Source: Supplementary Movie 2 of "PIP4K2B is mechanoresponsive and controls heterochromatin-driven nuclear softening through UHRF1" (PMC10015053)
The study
The authors work on PIP4K2B, a lipid kinase found prominently in the nucleus, and ask what it does in the mechanics of cultured cells. They silence it with short hairpin RNAs (Sh-PIP4K2B) and compare with an empty-vector control (Sh-Ctrl).

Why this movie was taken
It belongs to the cell spreading assay. Human hTERT-RPE1 epithelial cells were trypsinised, suspended in Ringer buffer and dropped onto fibronectin-coated glass on the microscope. The supplement lists four conditions, one representative cell each: Sh-Control, Sh-Control with YAP-S6, Sh-PIP4K2B, and Sh-PIP4K2B with YAP-S6. YAP-S6 (YAP-S6A) is a nuclear mutant of YAP, a transcriptional regulator in mechanotransduction. Imaging is transmitted light (DIC, 63x); there is no fluorescent marker. Conditions seem to follow one another, introduced by title cards (the first reads "RPE1 cells Sh-Ctrl"); the order of the later ones is not confirmed. The methods give one frame every 2 min; the printed clock is in minutes and reads 58 min in the last frame. Scale bar 20 µm.

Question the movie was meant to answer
How does each cell's shape and spread area change over time after it meets the glass, and does this differ with PIP4K2B silencing, with YAP-S6, or with both?

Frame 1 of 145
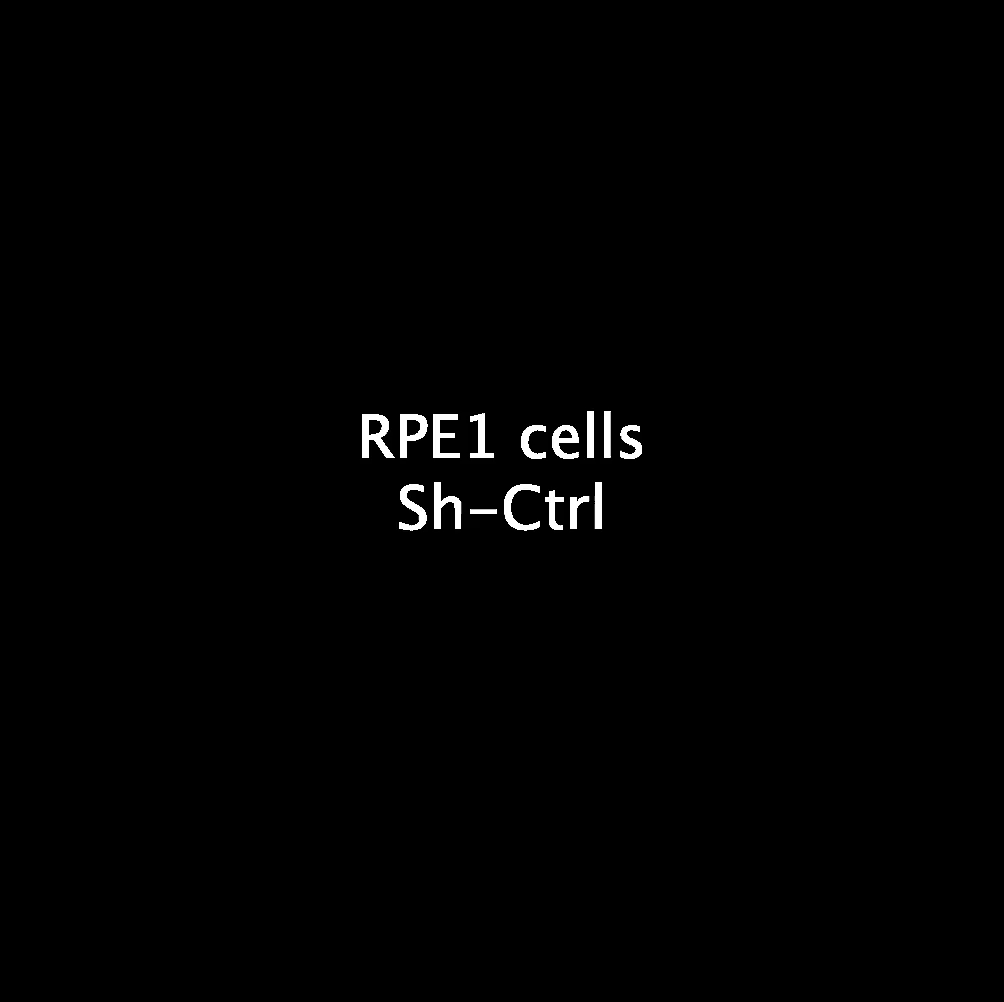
The system is a single human RPE1 epithelial cell rebuilding its attachment to a matrix. Trypsin has cut its old contacts, so in suspension such a cell normally rounds up under the tension of its actomyosin cortex, with spare membrane stored in folds and blebs. On fibronectin, integrins bind the ligand and cluster, and signalling through Src, FAK and Rac drives Arp2/3-dependent actin growth that pushes a thin lamella outward. Myosin II and maturing adhesions then pull against the glass, and membrane tension and cortical contractility help set how fast and how far the cell flattens. The nucleus is coupled to this cytoskeleton, and in other work spreading and tension favour nuclear YAP, which in turn promotes genes for adhesion and cytoskeletal proteins.

The experiment asks whether PIP4K2B, a largely nuclear kinase that phosphorylates PI5P to make PI(4,5)P2, affects this mechanical behaviour, and whether nuclear YAP-S6 changes the outcome. Spread area and edge shape over about an hour are the readouts.

No cell is visible yet: the card only announces the Sh-Ctrl cell, whose PIP4K2B should be intact. It will provide the baseline for the other conditions, with one cell representing each.

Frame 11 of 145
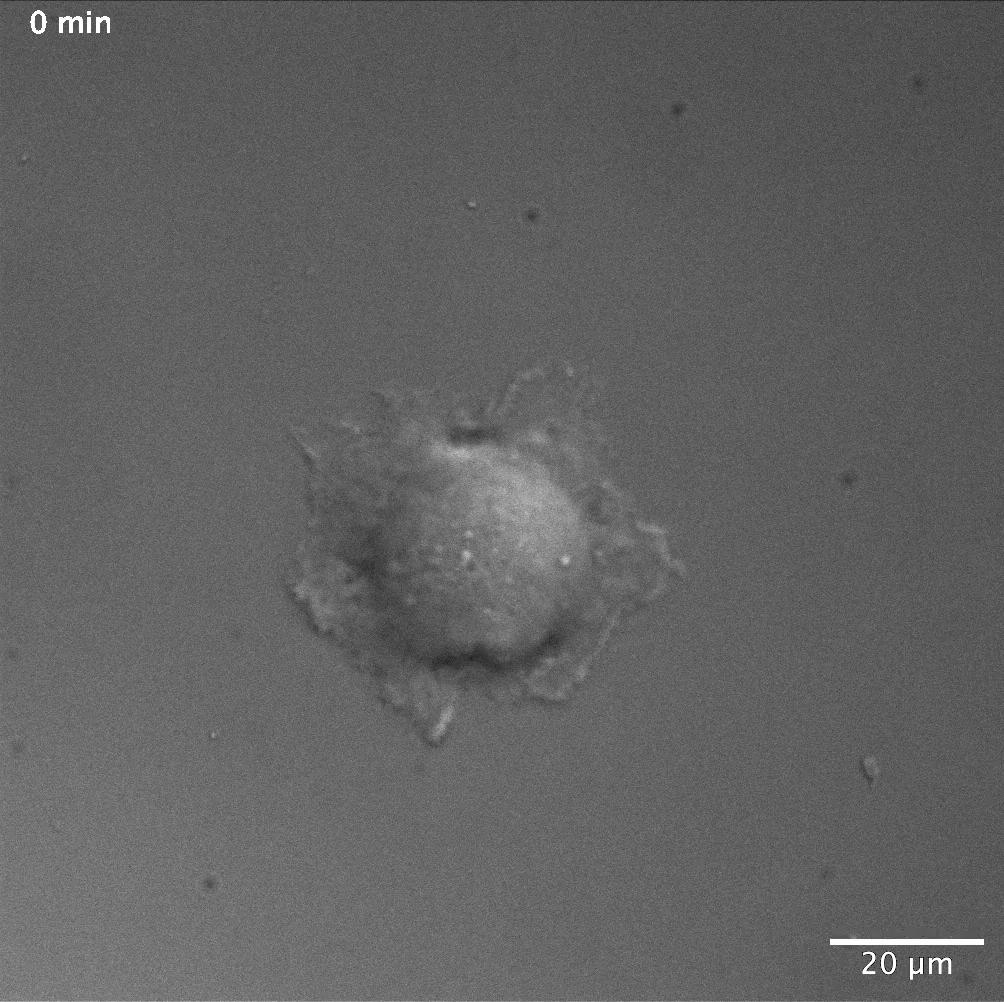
The control cell has already engaged the fibronectin and is flattening from its base while most of its volume still sits in a rounded body. The central dome, about 25-30 µm across and probably containing the nucleus, is ringed by a thin lamella that brings the cell to about 50 µm wide. Zero on the clock is therefore the start of recording, not first contact, and the earliest attachment phase is missing; curves from different cells will depend on how far each had spread by then.

The lamella extends on all sides, as expected when integrins bind ligand all around the base and Rac-Arp2/3 actin growth has no preferred direction. Its edge is uneven, with pointed corners and thickened folds. The corners are probably held by early adhesions with the margin drawn in between them, and the folds are probably ruffles where the membrane has lifted off the glass. A single time point cannot show which parts are advancing or retracting.

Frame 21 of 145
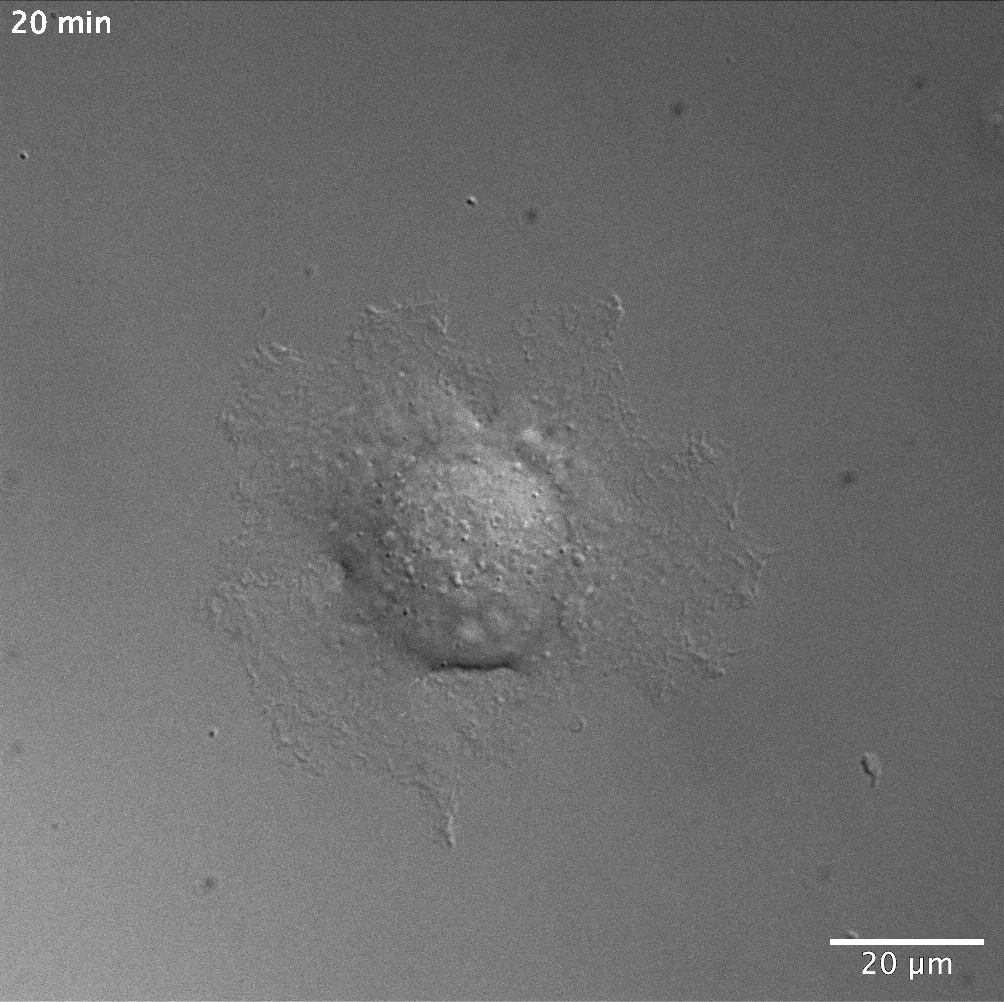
The control cell pushes its lamella out on all sides, then stops gaining area. It widens from about 50 to 65 µm in the first 4 minutes and to about 72 µm by 10, and its spread area, which grows from about 1,700 to 3,200 µm², is essentially complete by 14 minutes. This is probably a fast Arp2/3-driven phase fed by stored membrane, slowing as membrane tension, retrograde flow and myosin pulling oppose protrusion; in other epithelial cells, membrane reserves and tension do limit spreading in this way (PMC3728925). The first burst is too quick to depend on new YAP transcription, so it mainly reflects machinery the cell already had.

The thick early rim, probably ruffles, gives way to a thin, wrinkled lamella with a ragged edge and clefts between lobes. At 12 minutes a narrow spike grows out from the corner of one lobe and by 16-20 minutes reaches about 8 µm beyond that lobe's earlier edge, so local protrusion continues there after the rest of the margin has slowed. The early corners moved outward with the edge, so they were not fixed anchors as I suggested.

The central body stays domed at about 26 µm across, so peripheral spreading outpaces its flattening; the granules now sharp on it may partly reflect a focus change.

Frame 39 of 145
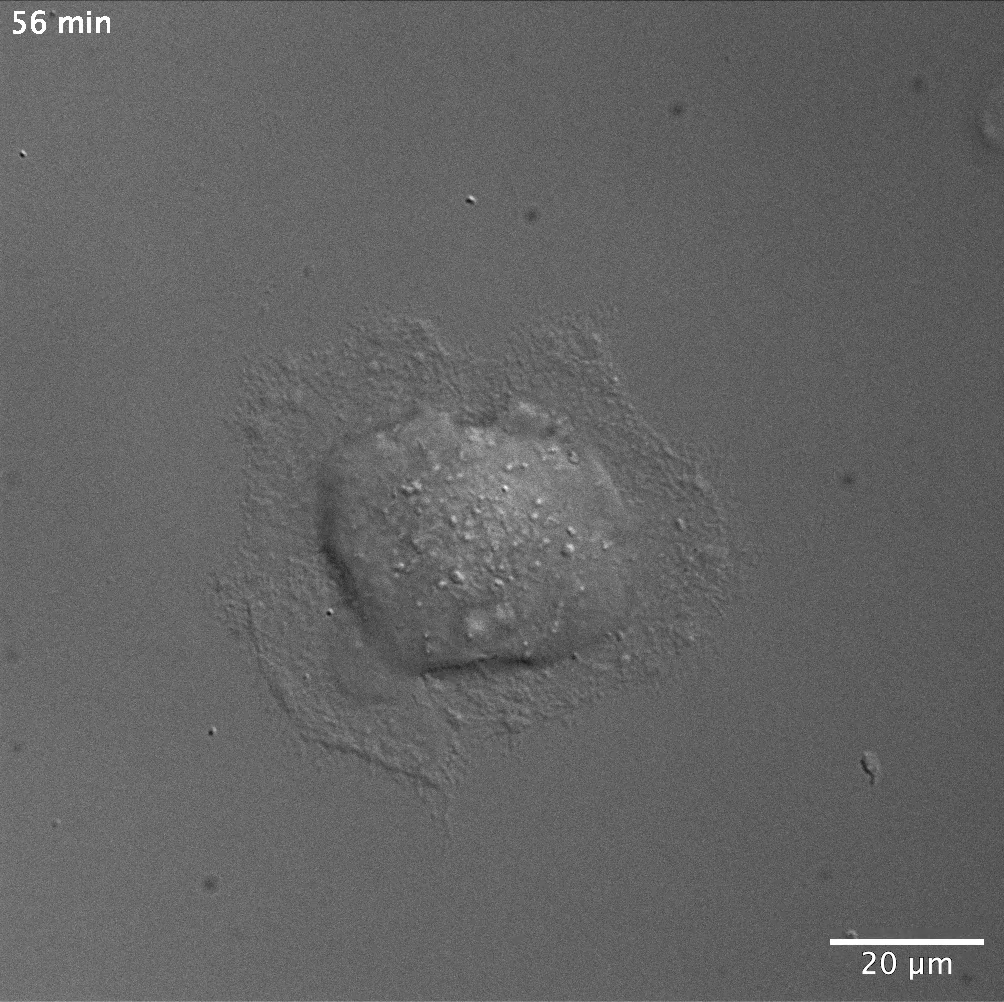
The control cell stops gaining area and instead redistributes its thick central cytoplasm over the lamella. From 20 to 56 minutes its outer width goes from about 75 to 70 µm and its spread area falls by about 5%, while the body widens from about 26 to 40 µm. Smooth lobes swell around the steep dome from about 34 minutes; from 44 to 50 minutes the dome loses its own border, and dome and lobes form one broad body with its granules more dispersed. Probably the cortex holding the dome yields or is pulled outward by actomyosin anchored at adhesions, letting cytoplasm flow in; the lobes may be bleb-like bulges. The body is probably flattening, though DIC does not measure height. Spread area, set by the outer edge, would miss this second phase.

The margin becomes less ragged, and beside the thinning tail it forms a thickened, gently curved border. This suggests actin bundling under tension between adhesions, with protrusion and retraction nearly balanced, but neither actin nor adhesions are labelled.

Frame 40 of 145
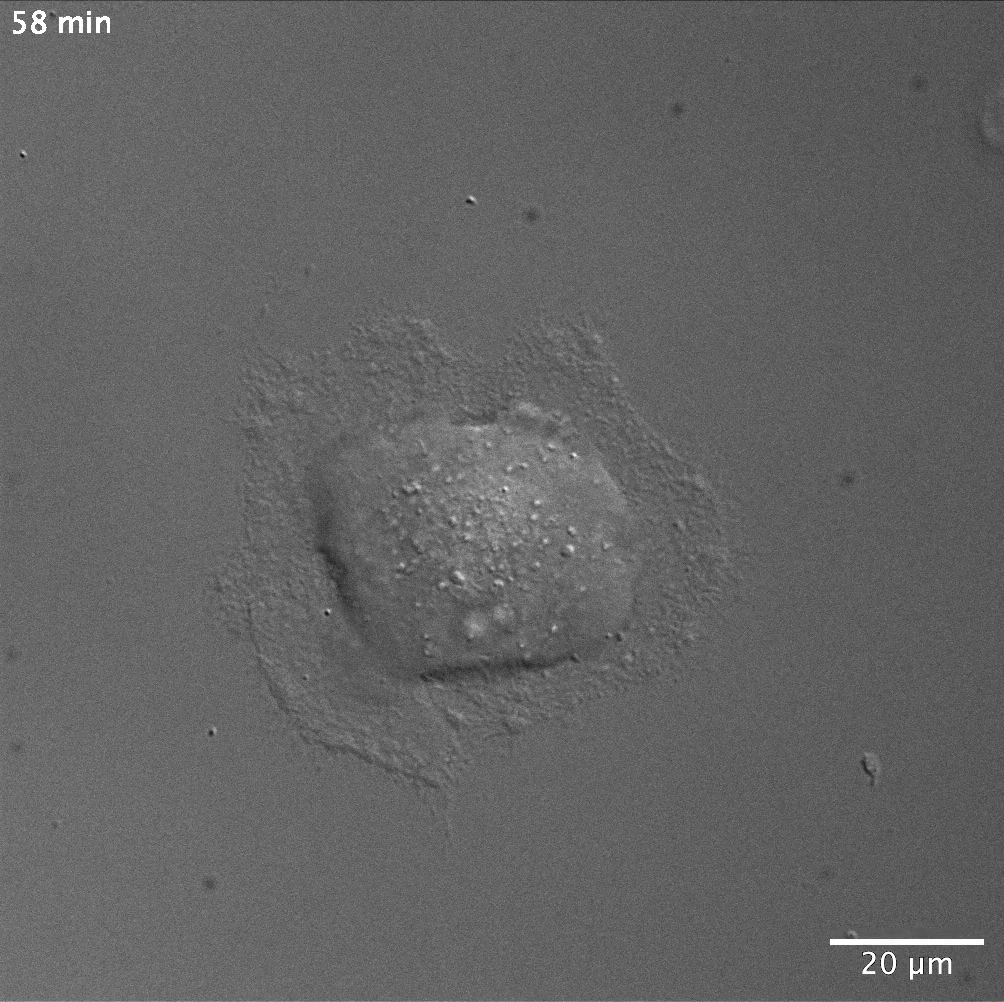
The control cell holds its outer footprint, still about 70 µm across, while its central body makes a last small adjustment. The small lumps along one side of the body merge into a smoother contour, and the neighbouring shoulder slopes more gently into the lamella. This probably means cytoplasm is still settling outward where the cortex has given way, though two minutes is too short to call it a trend. Most granules keep their positions, so the change is local to the body's border rather than a bulk flow of its contents. Two stretches of that border stay abrupt, perhaps where cortical tension still holds it.

The clock suggests this is the control's endpoint: a broad plateau in outer width, with a body still about 40 µm wide that has not merged fully into the lamella. The cell has therefore stopped widening without being fully flattened, and shows no clear front or rear. This is the baseline for the other conditions, from one cell only.

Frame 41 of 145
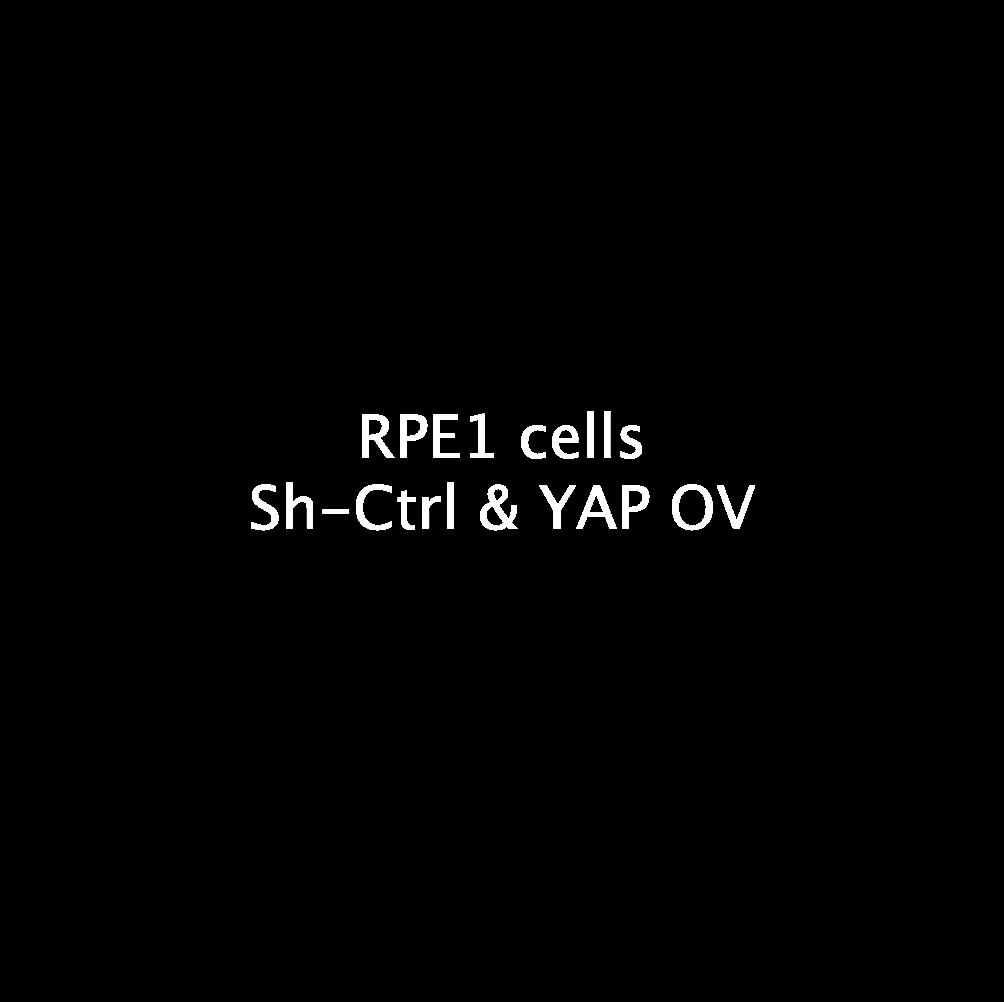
The movie now turns to a cell with intact PIP4K2B that overexpresses YAP, so the control's plateau at 58 minutes was indeed its endpoint. No cell is visible yet. "YAP OV" presumably means the nuclear mutant YAP-S6A, whose name suggests serines changed to alanine. In other work, removing the serines that LATS kinases phosphorylate frees YAP from 14-3-3 retention in the cytoplasm, letting it drive TEAD target genes even when a cell is rounded and under low tension.

This cell should therefore have been transcribing YAP targets before it was trypsinised, including genes for matrix, adhesion and cytoskeletal proteins. New transcription is too slow for the first minutes, but a stock of proteins already made could still alter early spreading. It could help adhesions form and hold, or raise contractility and oppose spreading. This condition tests whether extra YAP changes spreading by itself, which is needed to interpret any rescue in the silenced cell.

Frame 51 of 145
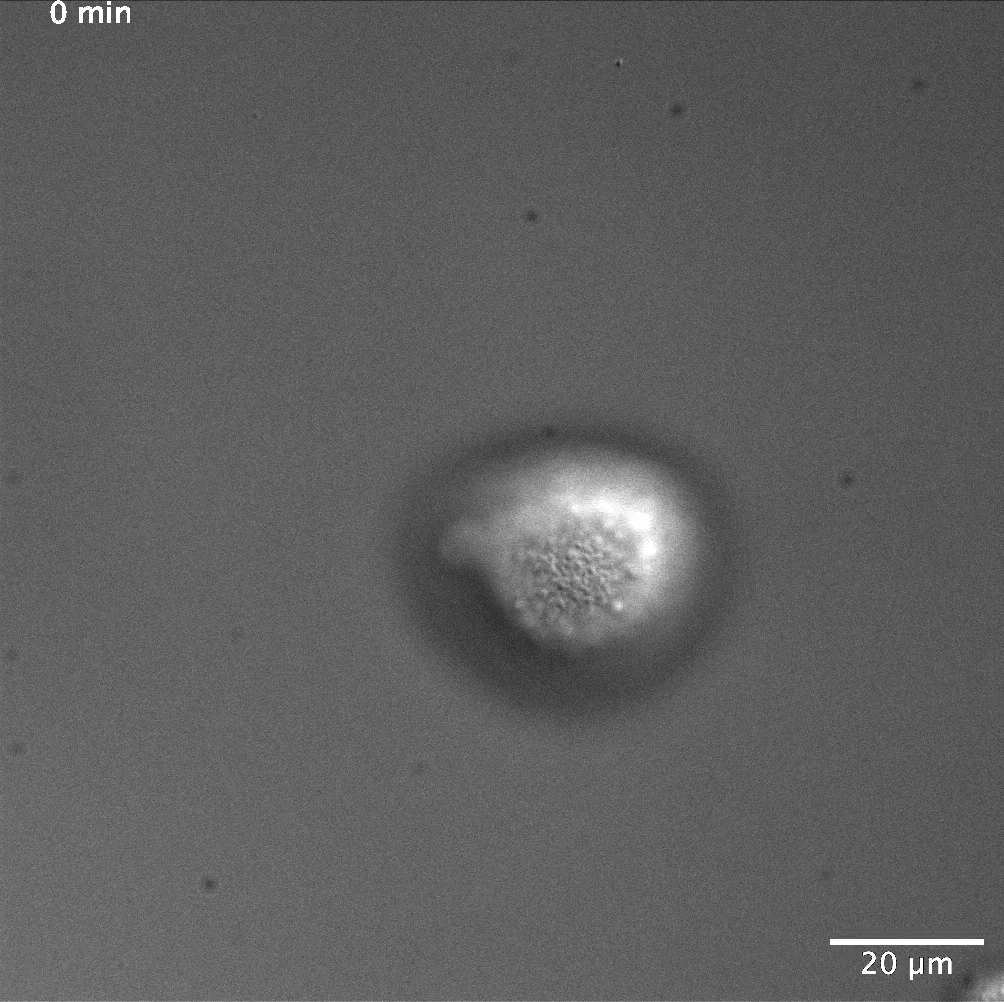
The YAP-overexpressing cell is still almost round at its time zero, held in by its actomyosin cortex, and shows no lamella yet. The bright part of its body spans about 27 µm, but the cell stands above the plane of focus and its true edge is blurred, so it may be wider than the control's dome. The control already had a lamella reaching about 50 µm. The broad dark surround is probably out-of-focus shadow from a tall cell, so it should not be counted as spread area.

A patch about 17 µm wide is in focus and finely rough, probably the underside near the glass, with membrane folds or microvilli that store surface for later spreading. Whether integrins have engaged there cannot be seen. A blunt, smooth bulge on one side, blurred and so probably off the glass, looks like a bleb, where cortical pressure pushes out weakly attached membrane; one frame cannot show whether it is growing.

This cell probably starts earlier in attachment than the control did, so its smaller footprint is not yet evidence that YAP slows spreading. Rates and final area will compare better than matched clock times.

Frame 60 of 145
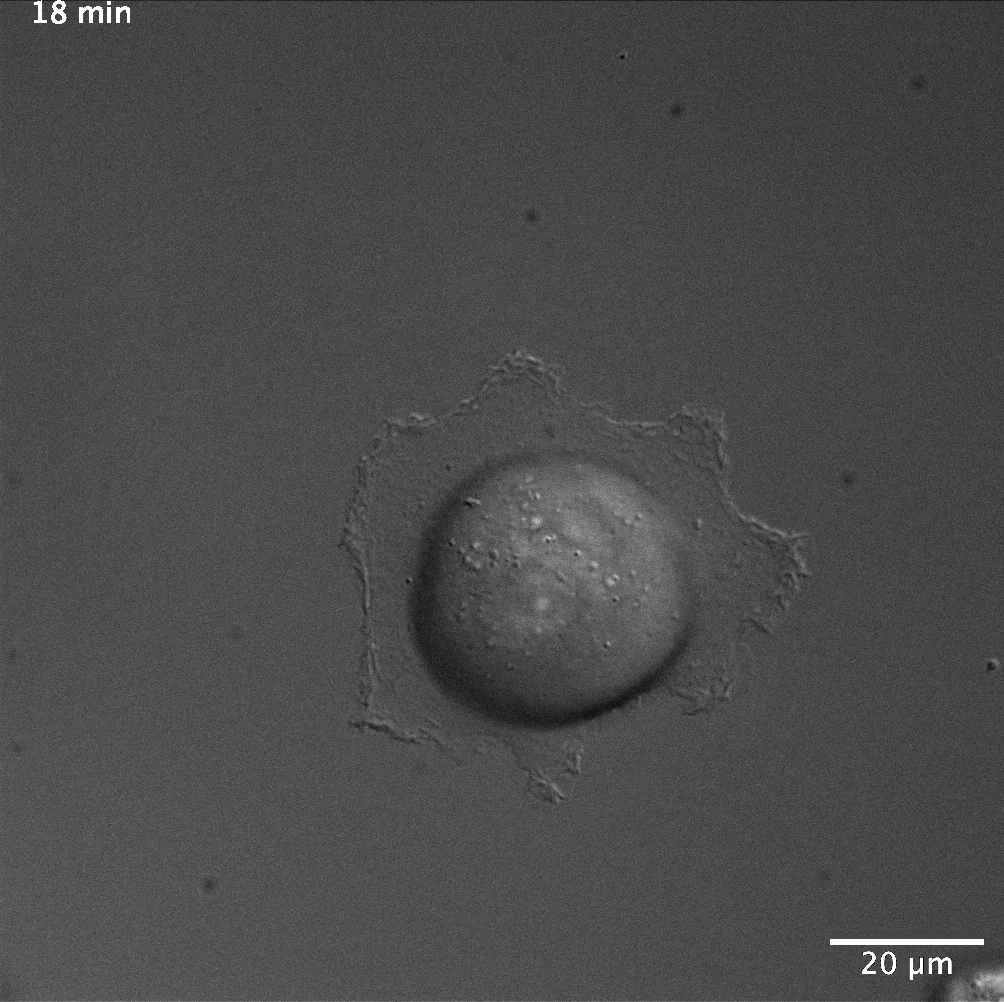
The YAP-overexpressing cell attaches and spreads, its lamella advancing on nearly all sides from the body's base. By 4 minutes the rough membrane patch is giving way to a smooth disc, and ruffles appear beside it, ringing most of the base by 6-8. The disc widens continuously into the outline of the dome by 10-12 minutes, so it is probably the body above the lamella and not a contact zone. The bleb rounds into a distinct sphere at 2 minutes and is gone by 6, probably because the cortex re-formed beneath it or its membrane was drawn into the spreading cell. Width reaches about 35-40 µm at 6-8 minutes, 48 at 12 and 60 at 18, with no clear plateau. From about 50 µm, this cell adds 12 µm in 6 minutes; the control added 15 in 4. Extra YAP therefore does not visibly speed spreading here.

Protruding lobes persist and move outward while the margin between them becomes concave, probably because Arp2/3-driven growth is favoured there and tension restrains the rest.

The dome broadens from about 32 to 35-36 µm between 12 and 18 minutes, and its border softens beside the largest lobe, suggesting flattening with local outflow of cytoplasm.

